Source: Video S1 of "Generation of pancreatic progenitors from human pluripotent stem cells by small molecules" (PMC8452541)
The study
The authors treat human pluripotent stem cells with different doses of CHIR99021 (CH), a GSK3 inhibitor that activates canonical Wnt signalling, and ask how dose affects what the cells become.

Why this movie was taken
It follows up one dose. SOX17-mCherry knock-in H9 human embryonic stem cells received 5 μM CH in RPMI for 24 h, then RPMI plus B-27 minus insulin for 2 days, the Wnt inhibitor Wnt-C59 (2 μM) for 2 days from day 3, and RPMI plus B-27 from day 5. It was filmed on day 9. There is a single greyscale panel, apparently bright-field or phase contrast; the mCherry reporter for SOX17 does not appear to be shown. Frame interval, playback speed and scale are not stated, and there is no visible clock or scale bar. Of 207 frames, about 94 are distinct.

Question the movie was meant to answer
What do the cells in this culture look like and do on day 9 after this dose, and does anything change or move during the recording?

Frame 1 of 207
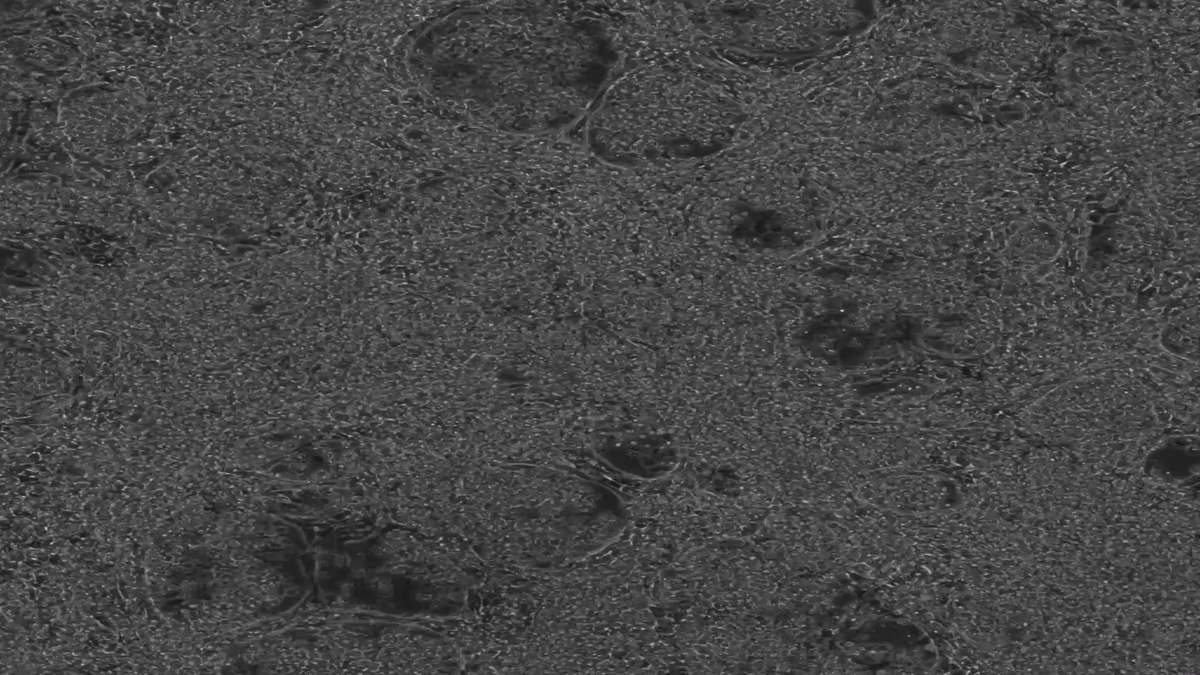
By day 9 these human embryonic stem cells have become a crowded, confluent sheet, the product of one timed pulse of Wnt signalling. CHIR99021 blocks GSK3, so β-catenin escapes degradation, enters the nucleus and, with TCF/LEF factors, switches on primitive-streak genes. In other work, Wnt dose helps decide whether such cells turn toward mesoderm or endoderm. Wnt-C59 then blocks Porcupine, stopping cells from secreting Wnt ligands; in mesoderm this shift from high to low Wnt favours cardiac progenitors, and cardiomyocytes commonly begin contracting at around this age. The recording therefore tests whether the 5 μM dose has produced tissue that beats, which a single frame cannot show.

The cells pack so tightly that few individual outlines can be followed, and small bright points cover the sheet, probably refractile cell edges and rounded or dead cells. The layer is not uniform: curved, bright-edged borders enclose rounded territories, and darker patches interrupt the texture. These are probably folds, raised domes or multilayered ridges, with thinner or out-of-focus areas between them; transmitted light alone cannot decide. Nor can it assign fate: the SOX17 reporter, which would mark endoderm (and some endothelium), is not shown, so cardiac identity remains a guess until movement is seen.

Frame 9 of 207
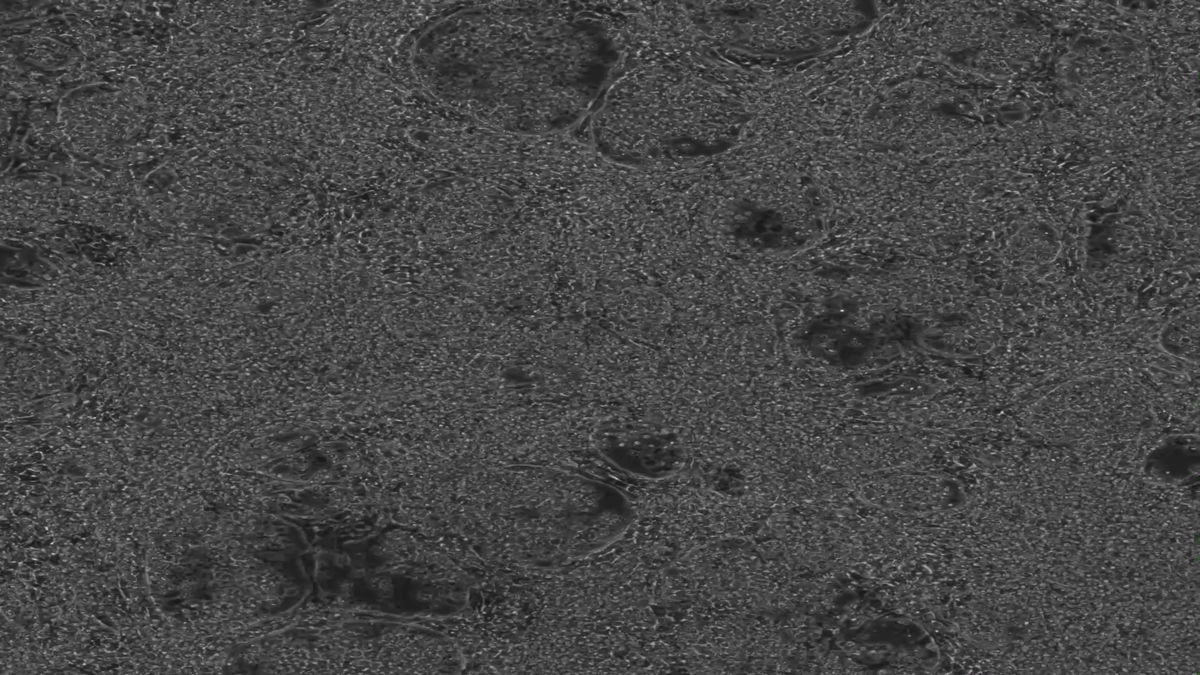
The sheet begins to contract, and the movement sweeps across it instead of starting everywhere at once. Tissue beyond the dark patches, on their far side from the middle of the sheet, is already shifting by frame 4 while the middle is at rest. The speckled pocket and the junction between the rounded territories follow by frame 6. By frame 9 they and the small dark spot have moved toward the dark patches, while the tissue that moved first is on its way back. The larger dark patches hardly move, so stage drift is unlikely; the layer itself is deforming.

Crawling cells would not normally carry whole blocks of the sheet so suddenly and in such an order. In cardiomyocytes, an action potential lets calcium in through L-type channels, calcium release from internal stores amplifies it, and troponin then allows myosin to pull on actin; gap junctions pass the signal between cells, so contraction can travel as a wave. That would fit, but one passage does not establish a beat. Recoil and repetition would. The frames also cannot tell whether the moving cells generate the force or are passively dragged.

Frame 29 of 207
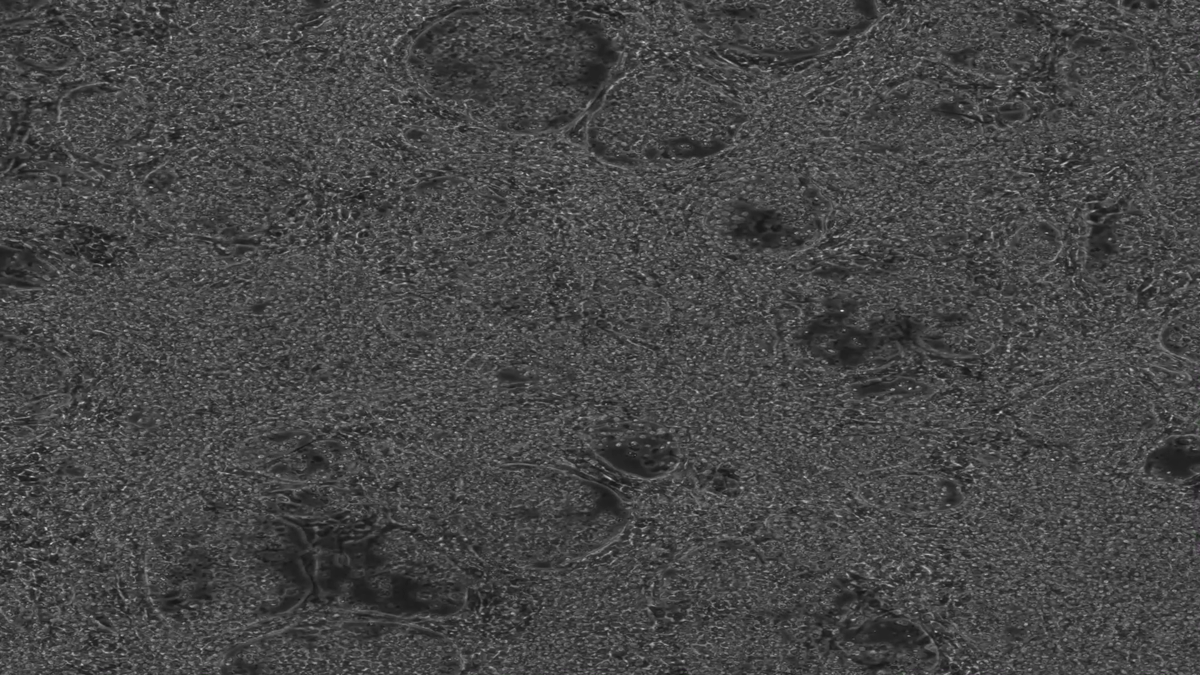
The tissue recoils and then contracts again, which makes a cardiac-type beat much more likely than crawling or a single collapse. The small dark spot, the speckled pocket and the nearby border slip back within a few frames and rest. Tissue beyond the dark patches then shifts first again, the pocket follows, and the spot is fully displaced by about frame 22 before all of them settle back. The large dark patches hardly move, so this is still strain within the sheet rather than stage drift.

Pull and return each take only a few frames, and both reach the middle after the tissue beyond the patches. As calcium is pumped back into stores by SERCA and expelled by the sodium–calcium exchanger, troponin blocks actin again and stretched matrix and neighbours probably pull the tissue back. The repeat in the same order would need pacemaker-like cells firing spontaneously, common in immature cardiomyocytes, and a signal spreading from one side. Rate cannot be given without a time scale, and two cycles do not establish regularity.

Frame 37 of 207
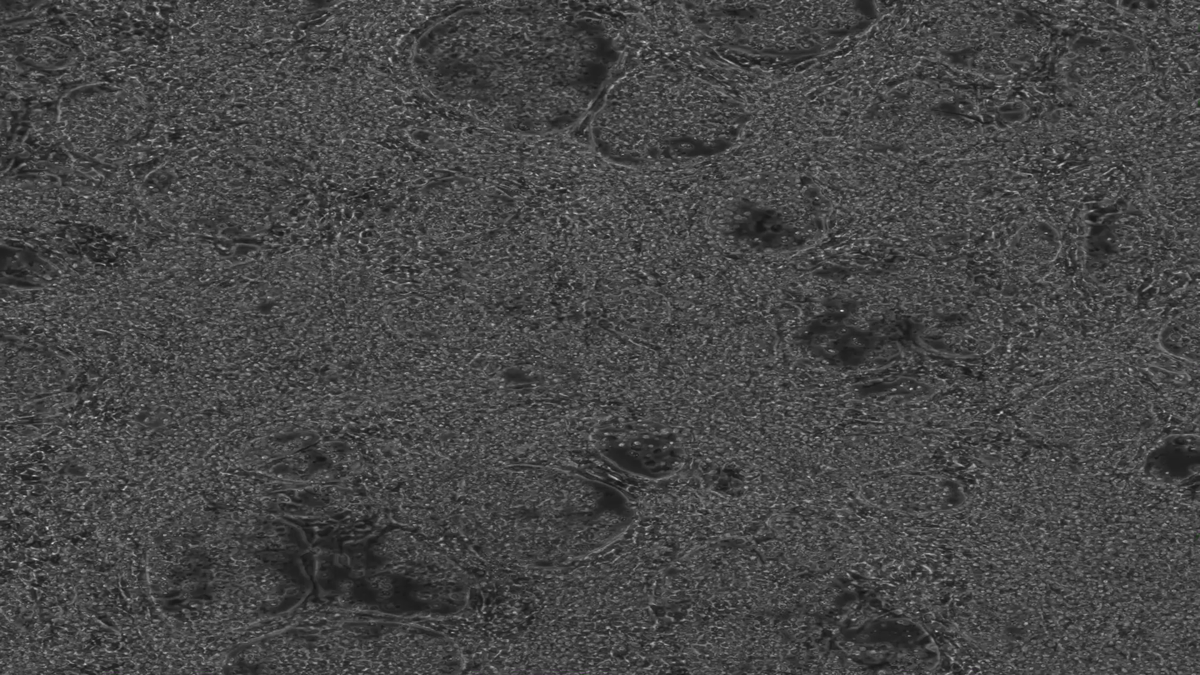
The sheet contracts a third time, and what looks like a rest in its middle is partly a delay while the movement crosses the tissue. At frames 29–31 the small dark spot and the speckled pocket are still, yet the tissue beyond the dark patches has begun to shift. At frame 32 that tissue is near its furthest point as the pocket and the junction between the rounded territories set off; the spot is fully displaced by frame 35 and still displaced at the end, so recoil is not yet visible. The large dark patches stay nearly fixed.

The same order along the same path suggests that activation reaches this field from beyond the dark patches each time. In human stem-cell cardiomyocyte sheets, a small group of pacemaking cells starts each excitation, which spreads through gap junctions (PMC5339708). In such cells, inward current through HCN channels and sodium–calcium exchange slowly depolarizes the membrane until calcium channels trigger the next action potential. The movement could instead spread partly by passive pulling through cell contacts and matrix. Without a calcium or voltage signal, these cannot be separated.

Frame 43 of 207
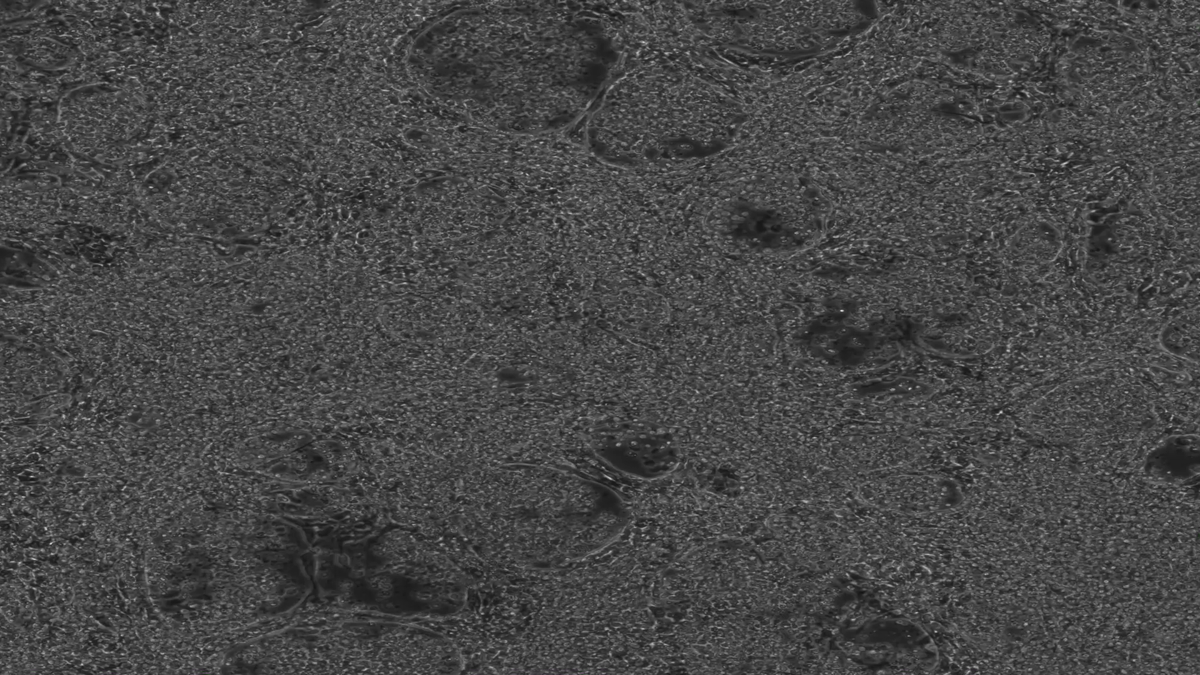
The tissue now relaxes, supplying the recoil missing from the last note and completing a third contraction cycle. The small dark spot, the curved border beside the speckled pocket and the junction between the rounded territories slip back together. Most of the return comes early, and the tissue then nearly stops, while the large dark patches to either side hold their places.

A recoil that slows as it proceeds suggests stored elastic strain being released: as calcium falls and myosin cross-bridges detach, the pull weakens, and stretched matrix, cell junctions and, in cardiomyocytes, titin probably draw the cells back against viscous drag. The still patches may mark tissue better anchored to the dish, or simply lying outside the strongest pull. Another pull-and-release cycle makes spontaneously beating cardiomyocytes the best explanation, though the movement alone cannot show which cells in the sheet generate force.

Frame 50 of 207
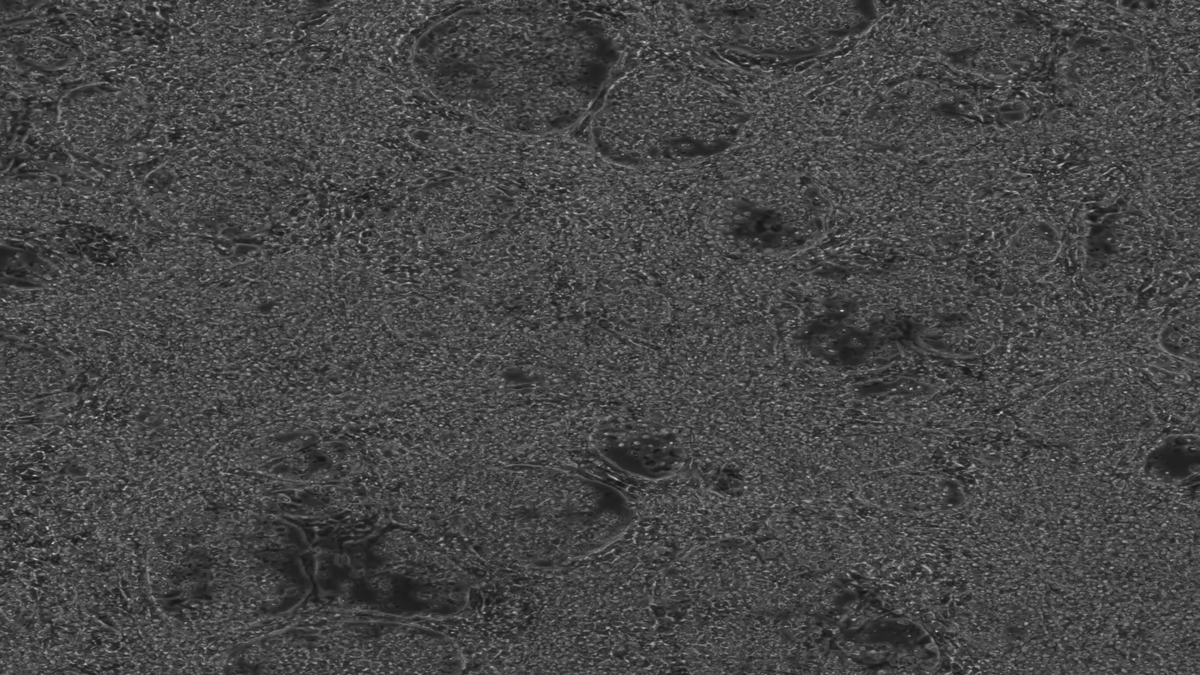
The sheet contracts a fourth time, and the stages of the sweep can be followed in order. Tissue beyond the dark patches is already strongly displaced at frame 45, while the small dark spot has barely left its resting place. By frame 47 the speckled pocket and the junction between the rounded territories have almost reached their furthest point, but the spot is only part-way. By frame 50 the spot arrives too, and the tissue that moved first is relaxing. The large dark patches again stay put.

Tissue nearer the source is therefore relaxing while tissue further along is still being pulled. That fits a contraction wave in coupled cardiomyocytes, where each cell develops force after its own action potential and calcium rise. The middle moves toward the side that contracts first, as expected if shortening there draws in tissue not yet activated, although viscous delay in a passively pulled sheet could add to the lag. A fourth pull along the same path supports spontaneous beating further, though uneven sampling of cycles still leaves its regularity unproven.

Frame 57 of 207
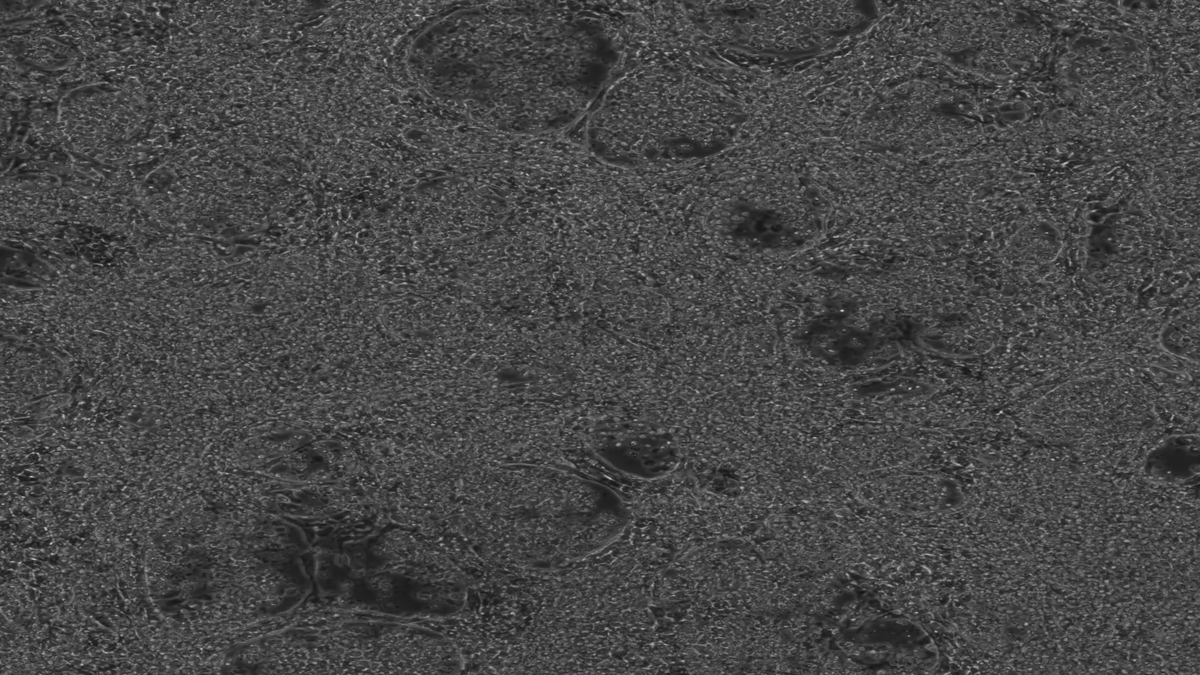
The sheet relaxes and completes its fourth contraction cycle. The small dark spot, the speckled pocket and the junction between the rounded territories drift back along the path they were pulled, over several frames rather than in one jump, and the tissue is nearly still by the end. The large dark patches barely move.

The return takes about as many frames as the pull, so no difference between contraction and relaxation speed can be read here. In other work, immature human cardiomyocytes lack T-tubules and have little SERCA (PMC4055054), so slow calcium removal would be expected, but this sampling is too coarse to show it. The tissue settles close to its earlier resting place, so the strain looks largely elastic: junctions and matrix probably store and release it without cells changing neighbours, though single cells cannot be followed. Repeated pull and release favours a beating cardiac outcome at this dose, but cell identity remains inferred.

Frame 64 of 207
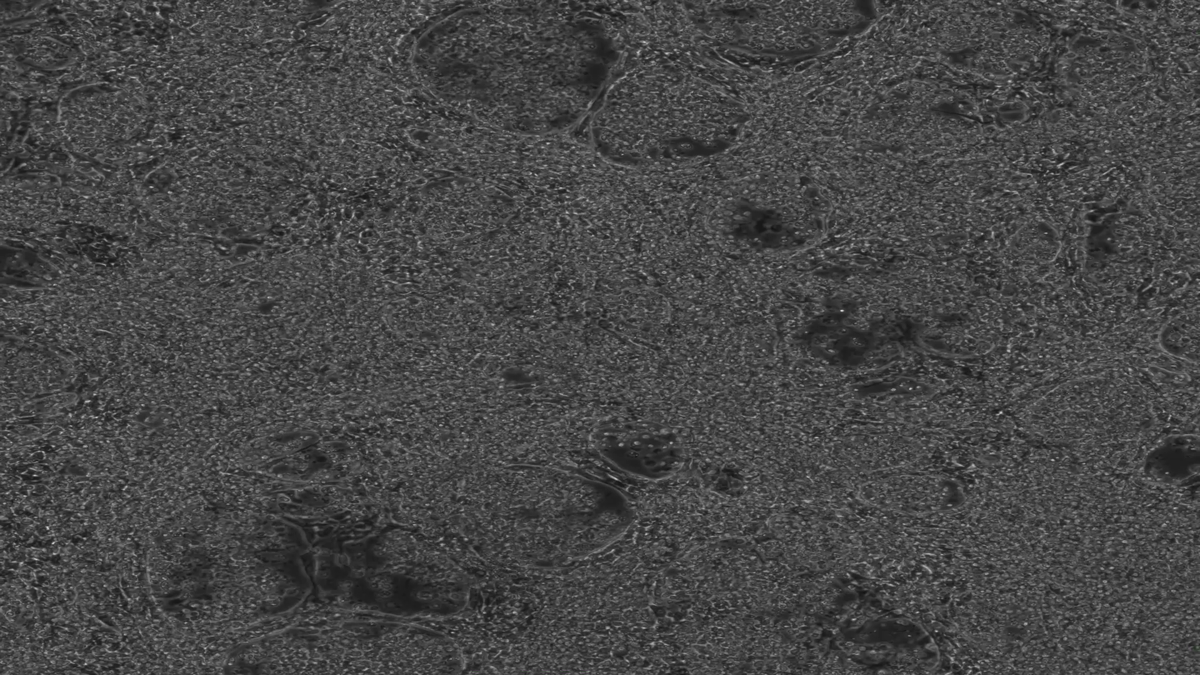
The sheet contracts a fifth time, again as a wave coming from beyond the dark patches. By frame 59 the tissue there is near its furthest displacement and the speckled pocket has begun to move, while the small dark spot has hardly started. The pocket and the junction between the rounded territories are fully displaced by frame 62, the spot by frame 64, and no recoil of the spot is seen yet. The largest dark patches again barely move.

The middle has now been pulled five times, at intervals of about 13–15 frames. This is the first real hint of a steady rhythm, though it cannot become a rate without a time scale. In coupled cardiomyocytes, the fastest pacemaker-like cells usually set the pace for their neighbours, while inactivated sodium and calcium channels leave a refractory period that prevents immediate re-firing. One such source, lying toward or beyond the side that moves first, probably drives this tissue. That remains a guess, because in other human cardiomyocyte sheets the order of contraction did not always follow the order of excitation (PMC7511828).

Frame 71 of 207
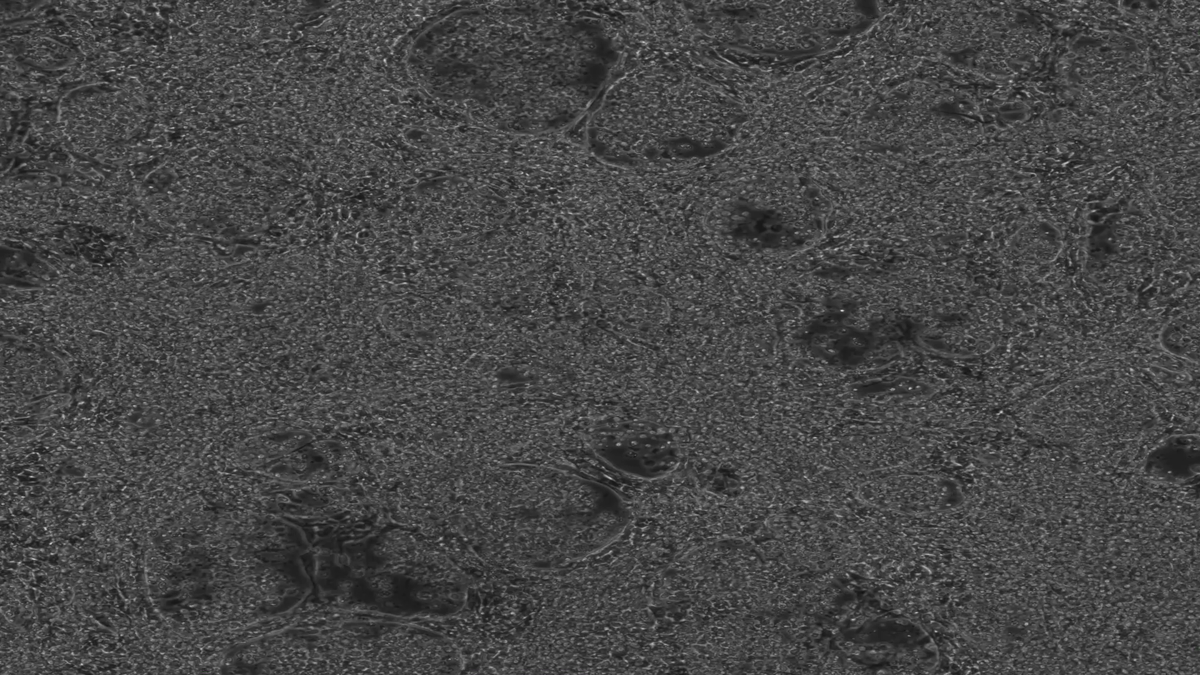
The sheet relaxes and completes its fifth contraction cycle. The small dark spot begins to slip back soon after the pull, covers most of the distance by mid-interval and then creeps the last part, about as long a movement as the pull.

The return is uneven. The small spot and a fainter one on its far side from the dark patches move furthest, the speckled pocket and the junction between the rounded territories move less, and the large dark patches stay almost fixed. As the middle withdraws from the patches it had been pulled toward, the tissue between must lengthen again, having shortened during the contraction. Active sarcomeres there could produce that shortening, while tissue behind the moving middle is probably stretched passively. Cells pushed from behind could also be compressed, so this only suggests where force arises. Beating cardiomyocytes remain the best explanation, with adhesion to the dish or matrix probably restraining the slower regions.

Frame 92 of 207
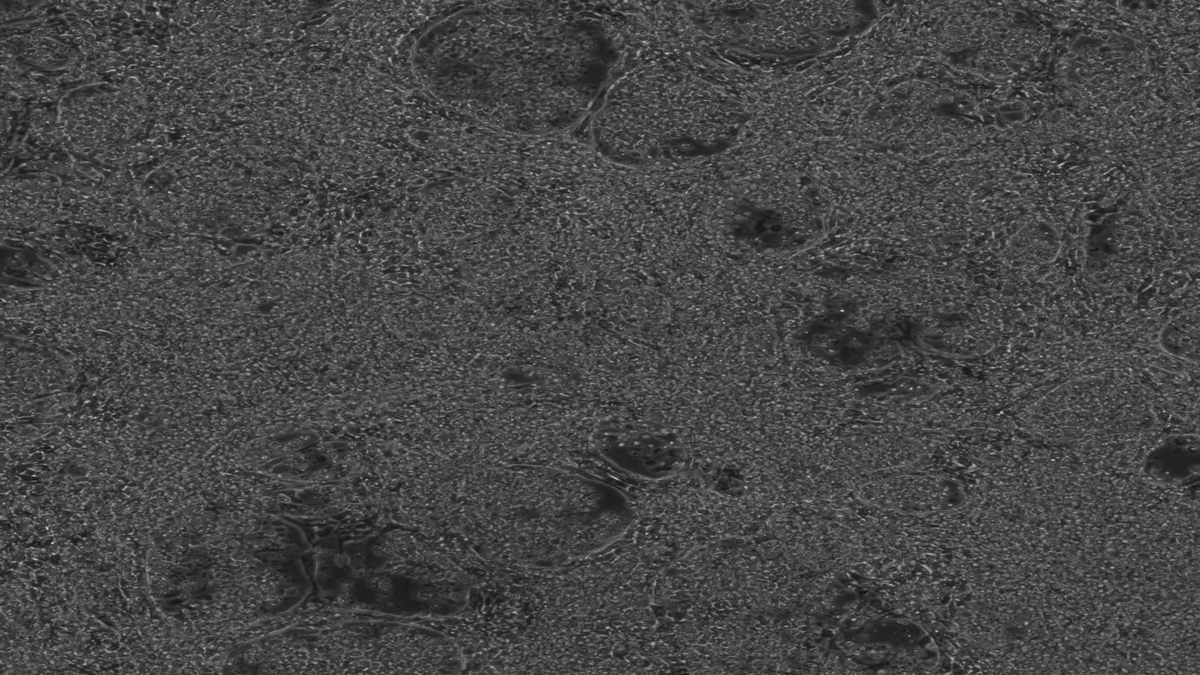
The sheet completes a sixth contraction cycle and begins a seventh, each sweeping from the tissue beyond the dark patches into the middle. In the seventh, the speckled pocket and the junction between the rounded territories are well displaced by frame 89 while the small dark spot is only half-way and the fainter spot behind it lags further; by frame 92 all have arrived. The large patches hardly move.

The two pulls lie about 13–14 frames apart, close to the earlier spacing, so a steady rhythm is now well supported, though not as a rate. Such regularity fits a pacemaker-like source capturing the tissue each time; a fairly constant interval probably reflects membrane channels recovering and calcium stores refilling before each firing. Irregular stromal tugging becomes less likely.

Pocket, spot and fainter spot move in sequence and by different amounts, with the more distant spots travelling furthest. The middle is therefore not carried as one block: strain is spread through the connected tissue and reaches its parts at different times.

